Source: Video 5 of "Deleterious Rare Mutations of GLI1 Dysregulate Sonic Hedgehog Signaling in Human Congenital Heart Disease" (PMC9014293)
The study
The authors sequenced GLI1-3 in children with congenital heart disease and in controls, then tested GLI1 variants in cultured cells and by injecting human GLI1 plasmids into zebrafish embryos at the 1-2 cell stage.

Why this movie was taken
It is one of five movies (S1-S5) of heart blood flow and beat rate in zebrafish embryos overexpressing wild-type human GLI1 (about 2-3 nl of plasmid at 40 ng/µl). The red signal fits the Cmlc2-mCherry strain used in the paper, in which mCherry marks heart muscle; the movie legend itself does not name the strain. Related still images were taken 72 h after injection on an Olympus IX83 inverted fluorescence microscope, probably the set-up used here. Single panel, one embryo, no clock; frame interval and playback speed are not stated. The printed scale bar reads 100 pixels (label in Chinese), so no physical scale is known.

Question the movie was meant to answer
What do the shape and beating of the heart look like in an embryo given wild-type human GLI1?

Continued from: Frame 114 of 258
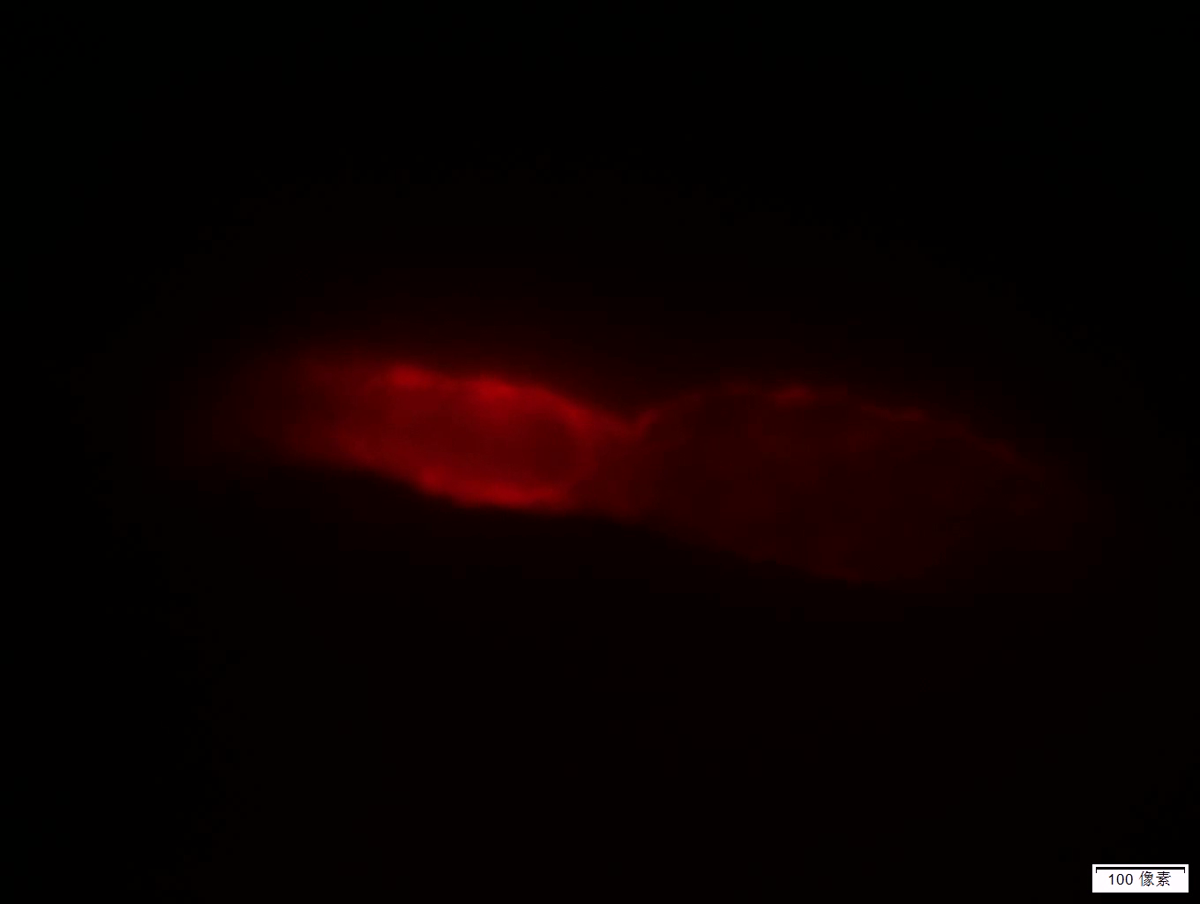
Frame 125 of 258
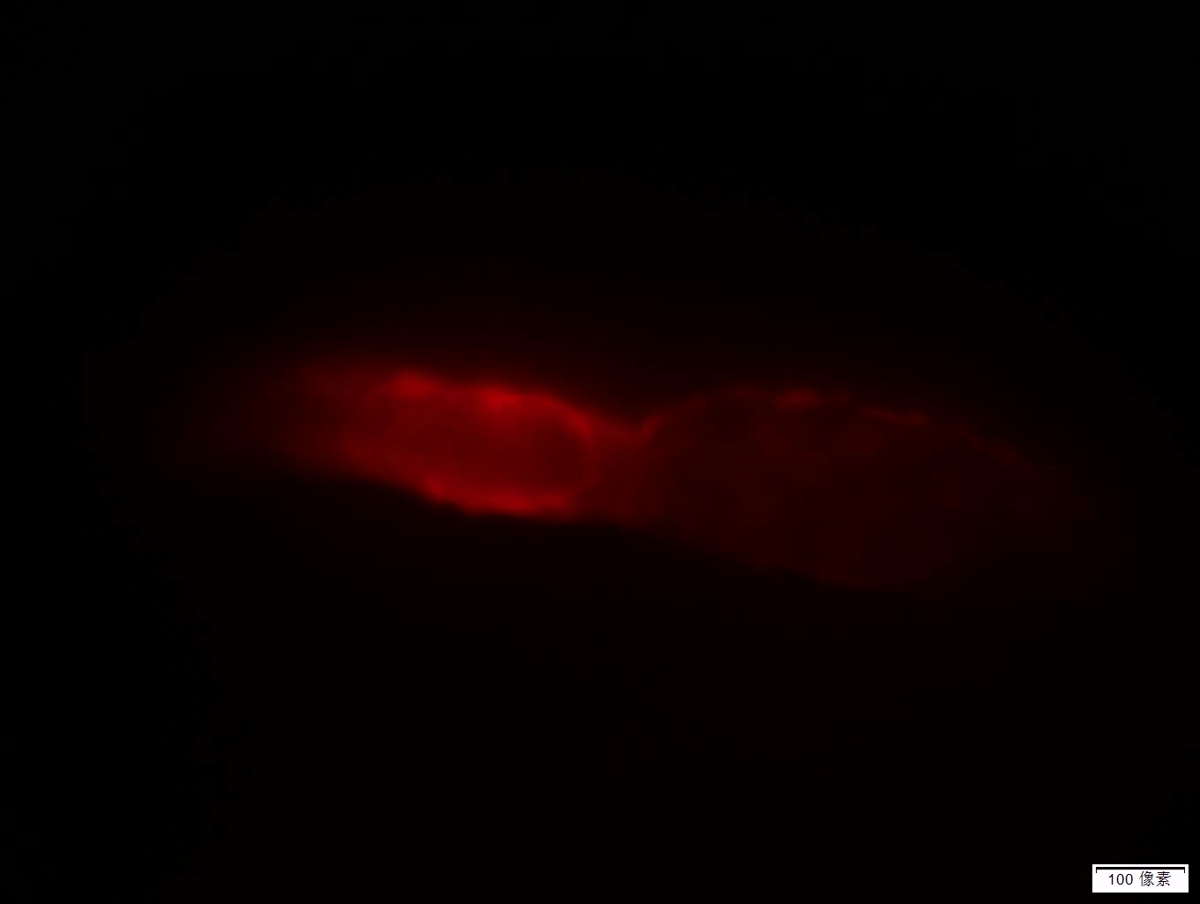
The heart finishes relaxing from its fourth beat and returns to diastole. After frame 114 the ventricle and canal notch settle a little further toward the atrium, mostly by about frame 118, and then hold still to 125 with the ventricular lumen open. The ventricle had already regained most of its length by 114, so relaxation looks fast at first and ends in a small, slower return. That tail probably reflects passive recoil of the heart wall and its attachments, perhaps with some early filling, rather than active shortening.

The atrium stays wide and shows no contraction. With sampling every one or two frames, an extra ventricular twitch like the earlier beats should have been visible, so the close of this beat shows no sign of an early afterbeat. If the pacemaker keeps its earlier spacing, the atrium should next contract at about frame 140, with the ventricle a few frames later.

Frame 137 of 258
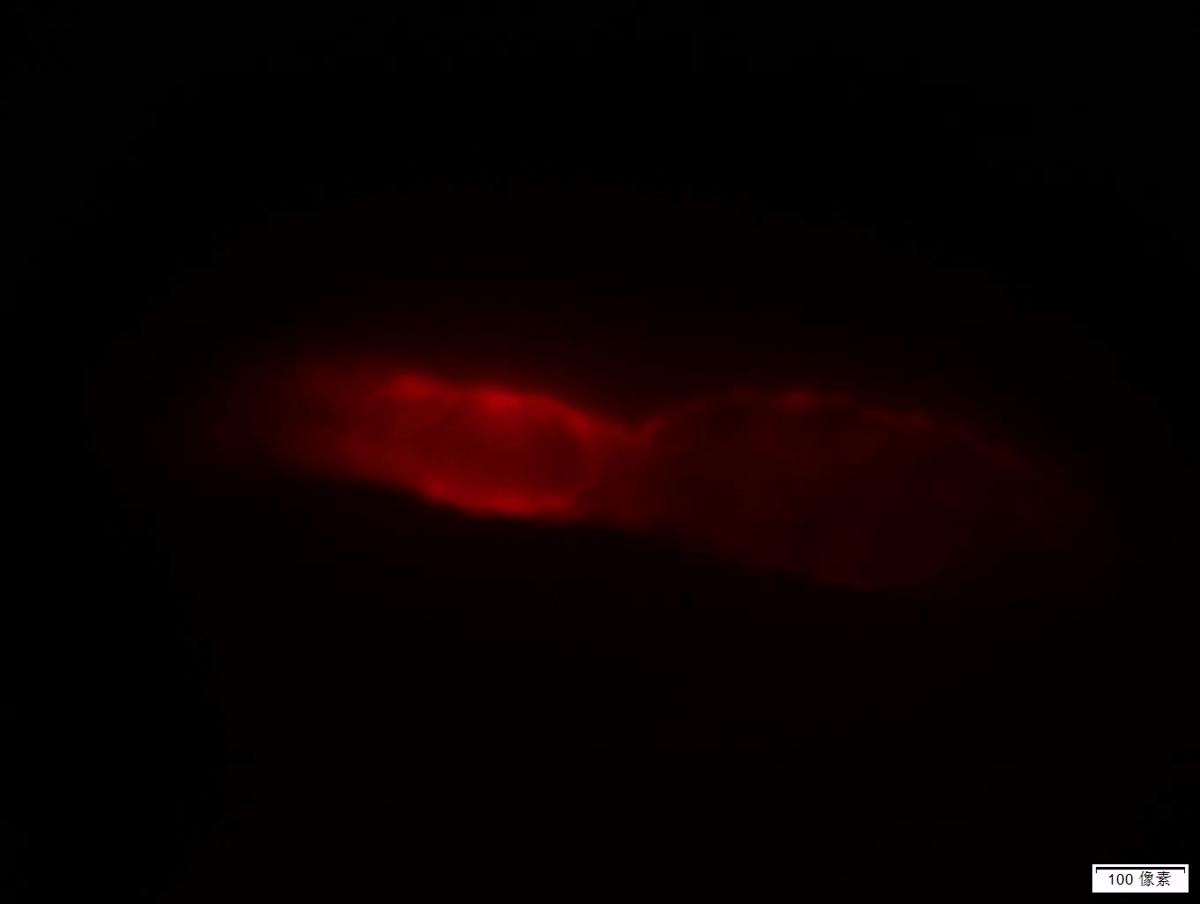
The heart stays in diastole from frame 125 to 137, with no contraction in either chamber. The ventricle keeps its length and open lumen, the canal notch holds still, and the atrium stays wide. The ventricle's canal end and the atrial wall look slightly different at 137, but frame 131 shows a similar change that is gone by 133, so this is within frame-to-frame flicker and not the start of a beat.

This rest resembles the earlier ones. The ventricular muscle has apparently finished its slow recoil and is holding its resting shape, with no visible further filling while the atrium is quiet. Since every second frame was sampled, an extra ventricular twitch as long as the earlier ones is unlikely here.

The inflow pacemaker is probably still depolarizing toward its next impulse, which mCherry cannot show. The atrial contraction expected near frame 140 is not yet overdue.

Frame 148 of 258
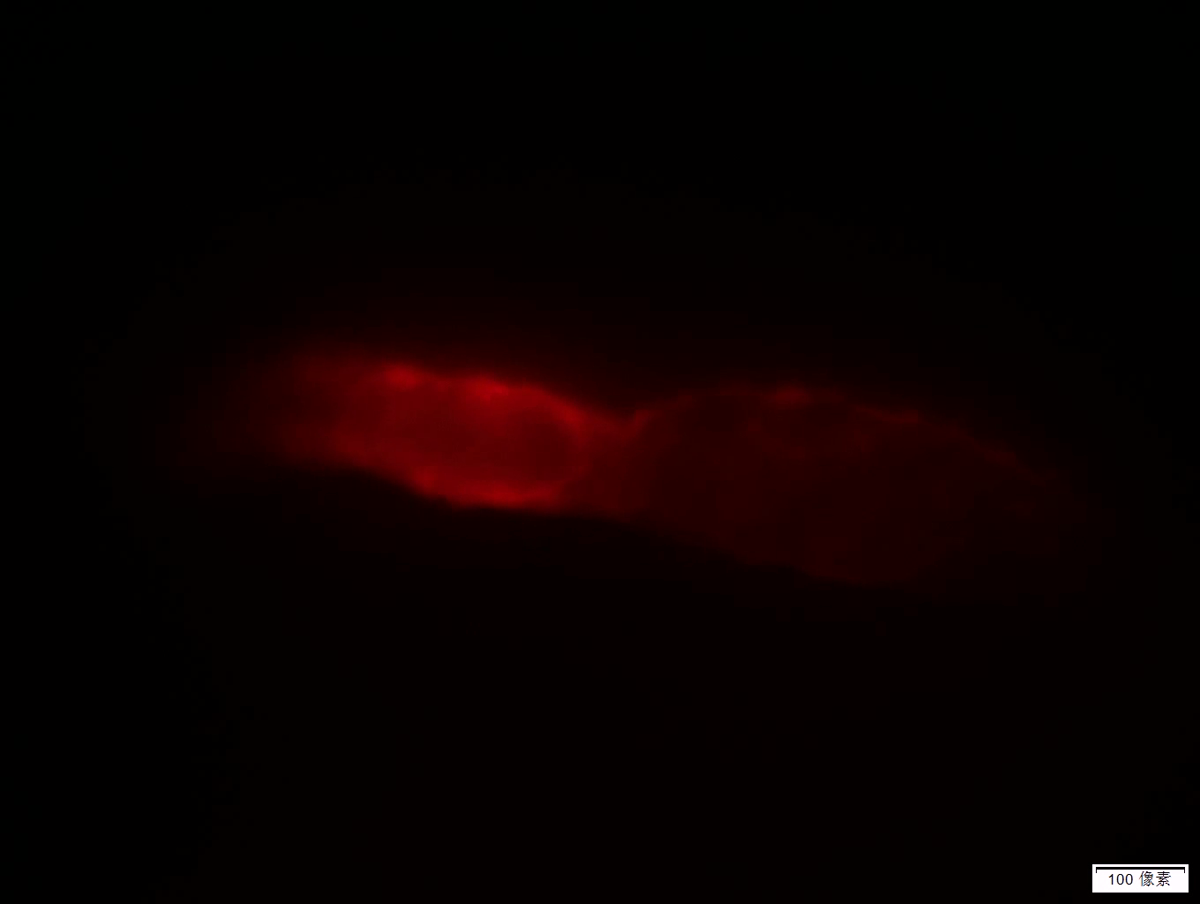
The heart makes its fifth beat in the usual order and on time. After rest to about frame 139, the canal is bright and its notch broad at 141, the look of late atrial contraction seen at frames 1, 35 and 70. The atrium's fullest inward stroke is not caught here, so its small change of outline says little about how strongly it contracted.

The ventricle follows within a few frames. At 143 its interior brightens as its canal end starts to draw back, so wall thickening and long-axis shortening begin together. It is shortest at about 145, with a puckered lower wall, and its canal end is furthest toward the outflow at 146 to 147. By 148 it has largely relengthened but is still displaced, towing the canal.

A dimmer lumen persists at 146. The ventricle's middle is again slightly wider than at rest, so the outline shows little emptying. Atrial and ventricular phases keep the same order and spacing as in earlier beats, so atrioventricular conduction probably remains one to one.

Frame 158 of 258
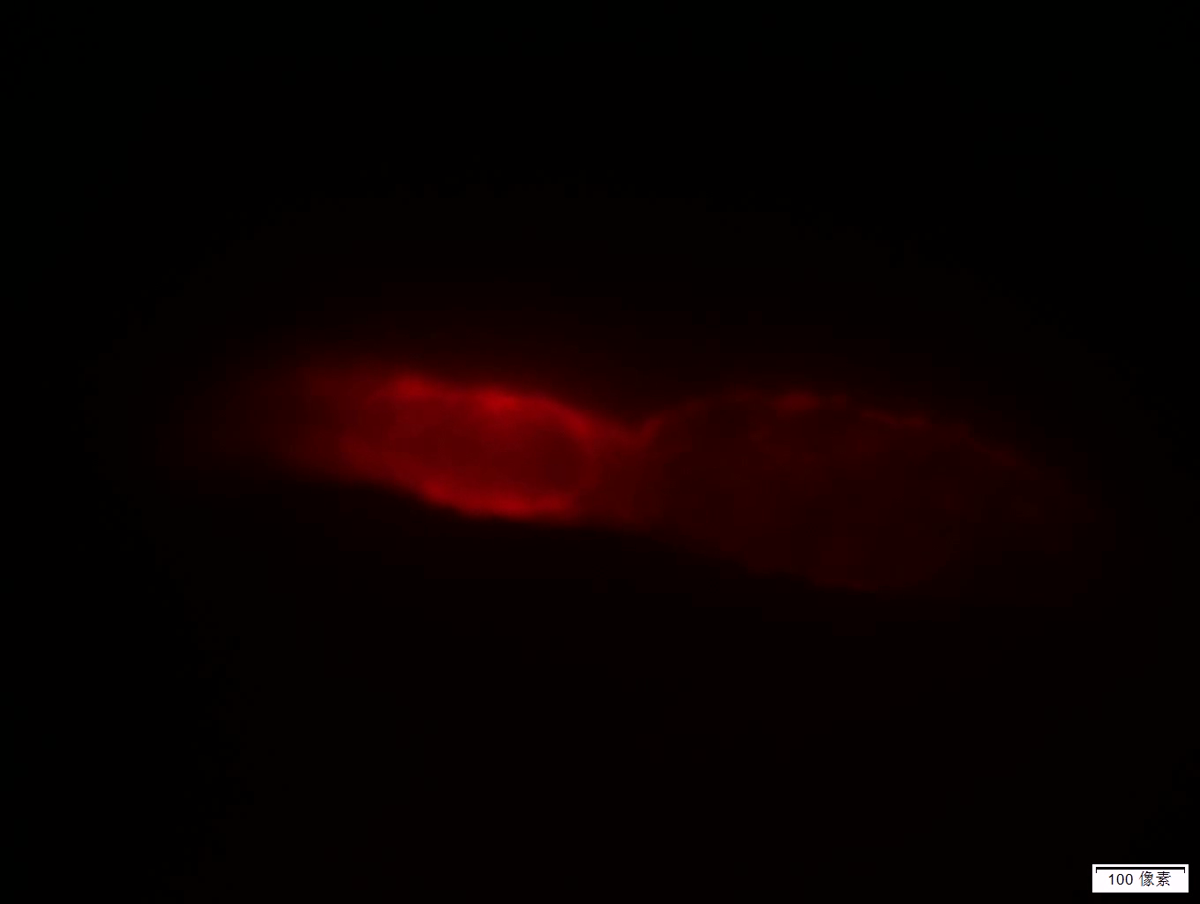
The heart finishes its fifth beat by moving back into its resting position, then stays in diastole to 158. The return is nearly complete by about frame 150 to 152, with at most a trace afterwards. The ventricle had already regained its length by 148, so this last step is displacement. The ventricle, canal notch and upper atrial wall all move back together with little change in shape, which fits passive recoil of the heart in its attachments once the ventricular muscle relaxes.

The atrium therefore travels with the ventricle, so a small shift of its wall alone should not be taken as atrial contraction. A contracting atrium instead narrows, its upper wall moving in against a still lower wall. The ventricular lumen stays open and does not widen, so no further filling is visible.

Peak ventricular shortening near frames 4, 38, 74, 109 and 145 gives roughly 35 frames per beat, and no afterbeat appears. The next atrial contraction is expected near frame 175.

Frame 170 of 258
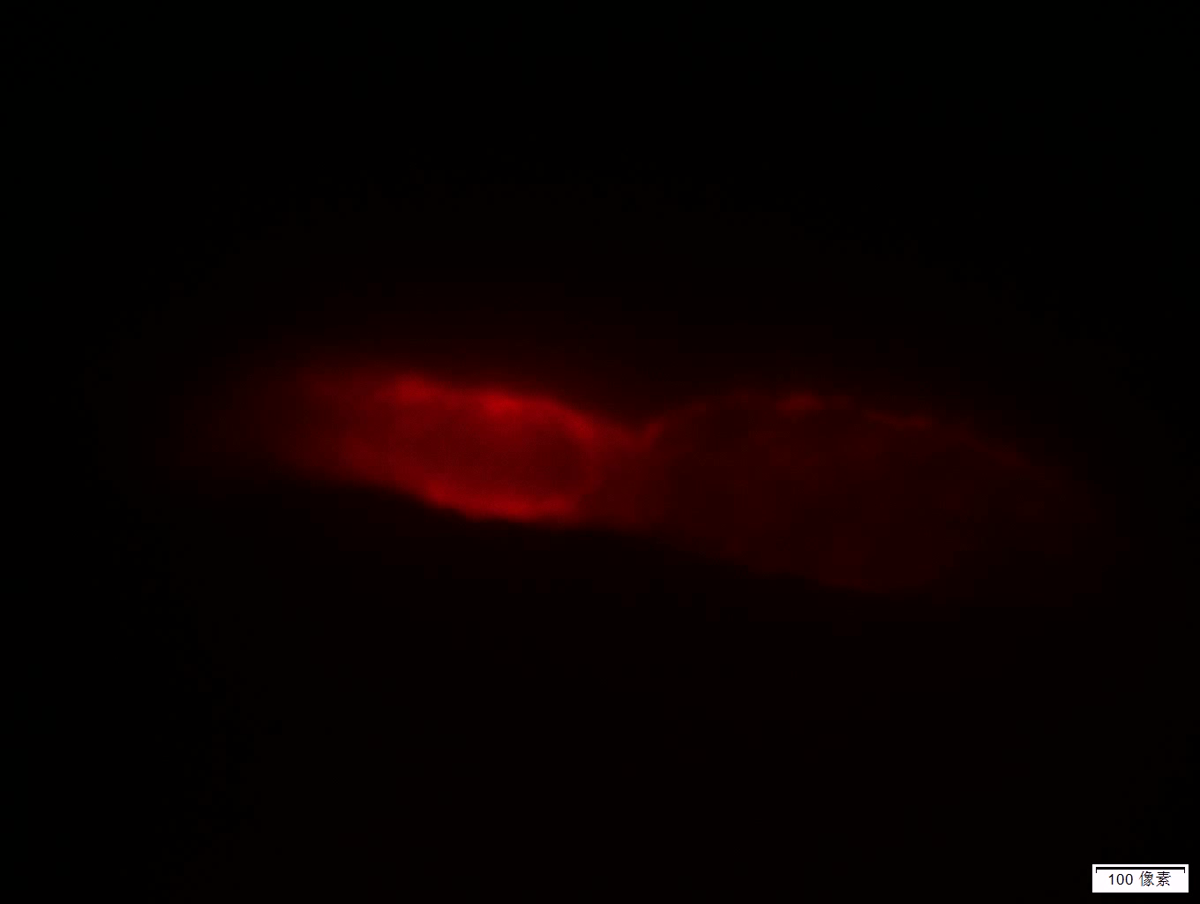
The heart stays in diastole through frames 158 to 170, with no contraction in either chamber. The ventricle keeps its length and open lumen, the canal notch holds its position, and the atrium stays wide; the small differences in wall sharpness come and go between neighbouring frames. With every second frame sampled, a ventricular twitch like the earlier ones should have been seen, so an extra beat is unlikely.

The recoil after the fifth beat had therefore ended by about frame 158, and the ventricle has again settled into a stable resting outline. This suggests that each beat is followed by full mechanical recovery, with no contraction left over, though the outline cannot show calcium or membrane voltage. Any filling during this rest is too small to widen the ventricle visibly.

The atrial contraction expected near frame 175 is not yet due, so this quiet period does not point to a missed pacemaker impulse.

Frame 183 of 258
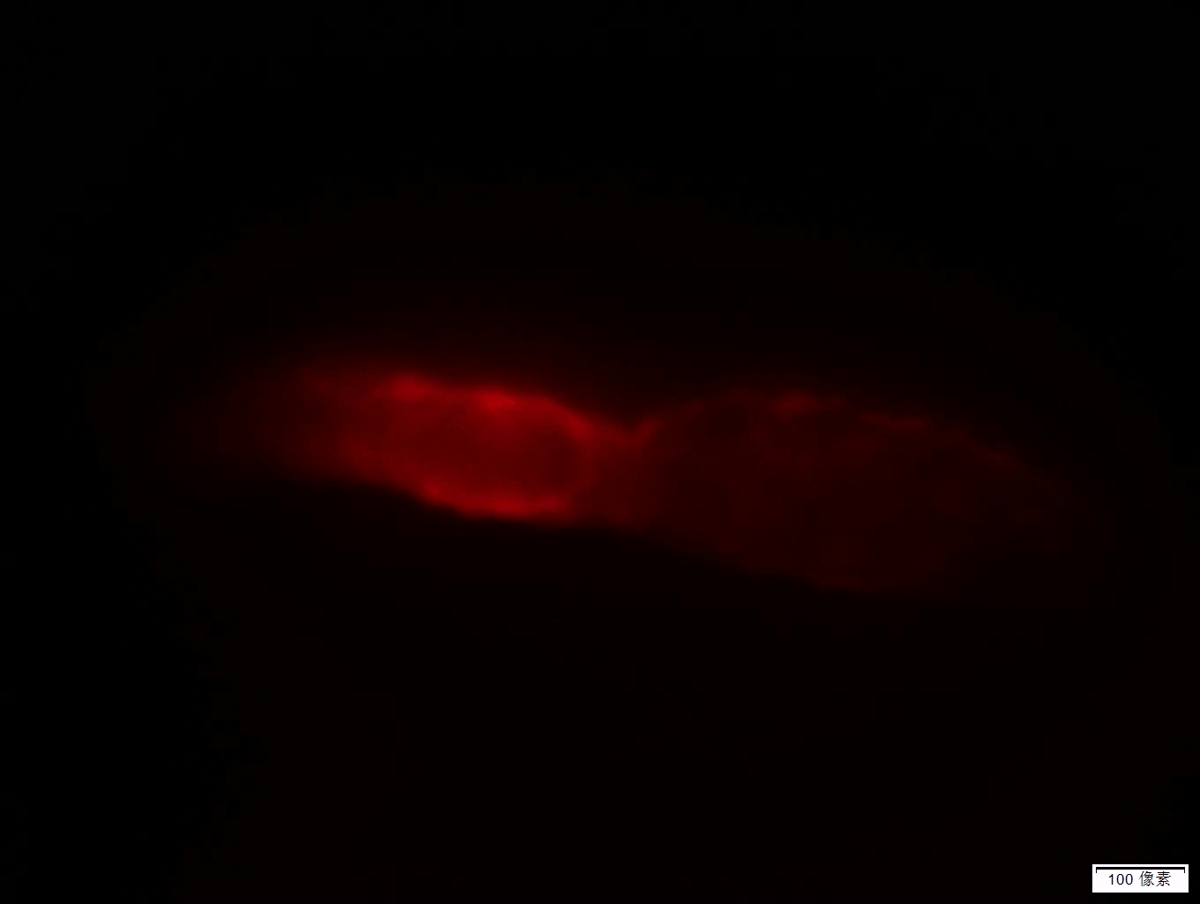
The heart makes its sixth beat, again in the order atrium then ventricle, close to the expected time. After rest through frame 172, the upper atrial wall moves inward at 173 and furthest at 174, narrowing the chamber by about a tenth, while the canal brightens and is drawn toward the atrium. The ventricle shifts with it but has not shortened, so it cannot be towing that wall. As at frames 34 and 107, this is active atrial contraction.

At 175 the atrial wall springs back while the ventricle's canal end begins to pull toward the outflow and its interior brightens. Shortening is greatest at about 176 to 177 and the whole chamber is displaced furthest at 178, with the junction towed along, so the impulse probably crossed the canal again. The ventricle is returning at 179, almost home by 181 and close to rest by 183.

The shortening comes about 32 frames after the last one, a few frames early relative to the usual spacing. The abrupt change between 174 and 175 suggests that a frame may be missing there, so the rhythm cannot be called irregular on this beat alone.

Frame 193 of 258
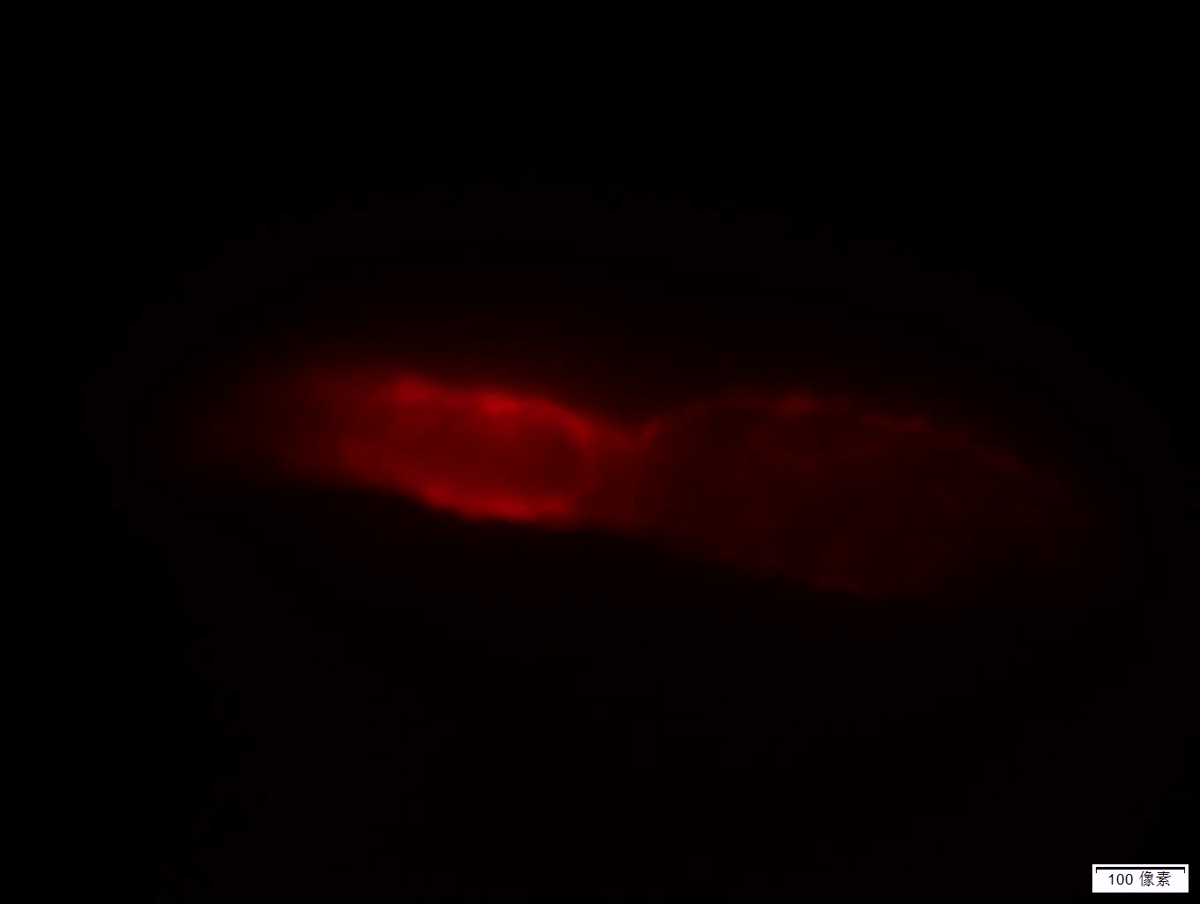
The heart is in diastole again: neither chamber contracts between frames 183 and 193. At most a trace of settling follows frame 183, small enough to be flicker, so the ventricle had essentially finished its recoil from the sixth beat. The ventricle keeps its length, rounded canal end and dimmer, open lumen. The canal notch stays put, and the atrial wall that moved inward at frame 174 remains in its wide, relaxed position.

The sixth beat may have come slightly early, yet no afterbeat appears. The ventricle also returns to the same resting outline as after earlier beats, so relaxation looks complete at the level of the wall. With gaps of only one to three frames, a twitch like the earlier ones would probably have been seen. The pacemaker is probably between impulses. If the spacing holds, the atrium should contract again at about frame 208 to 210, and that timing will help show whether the sixth beat was really early.

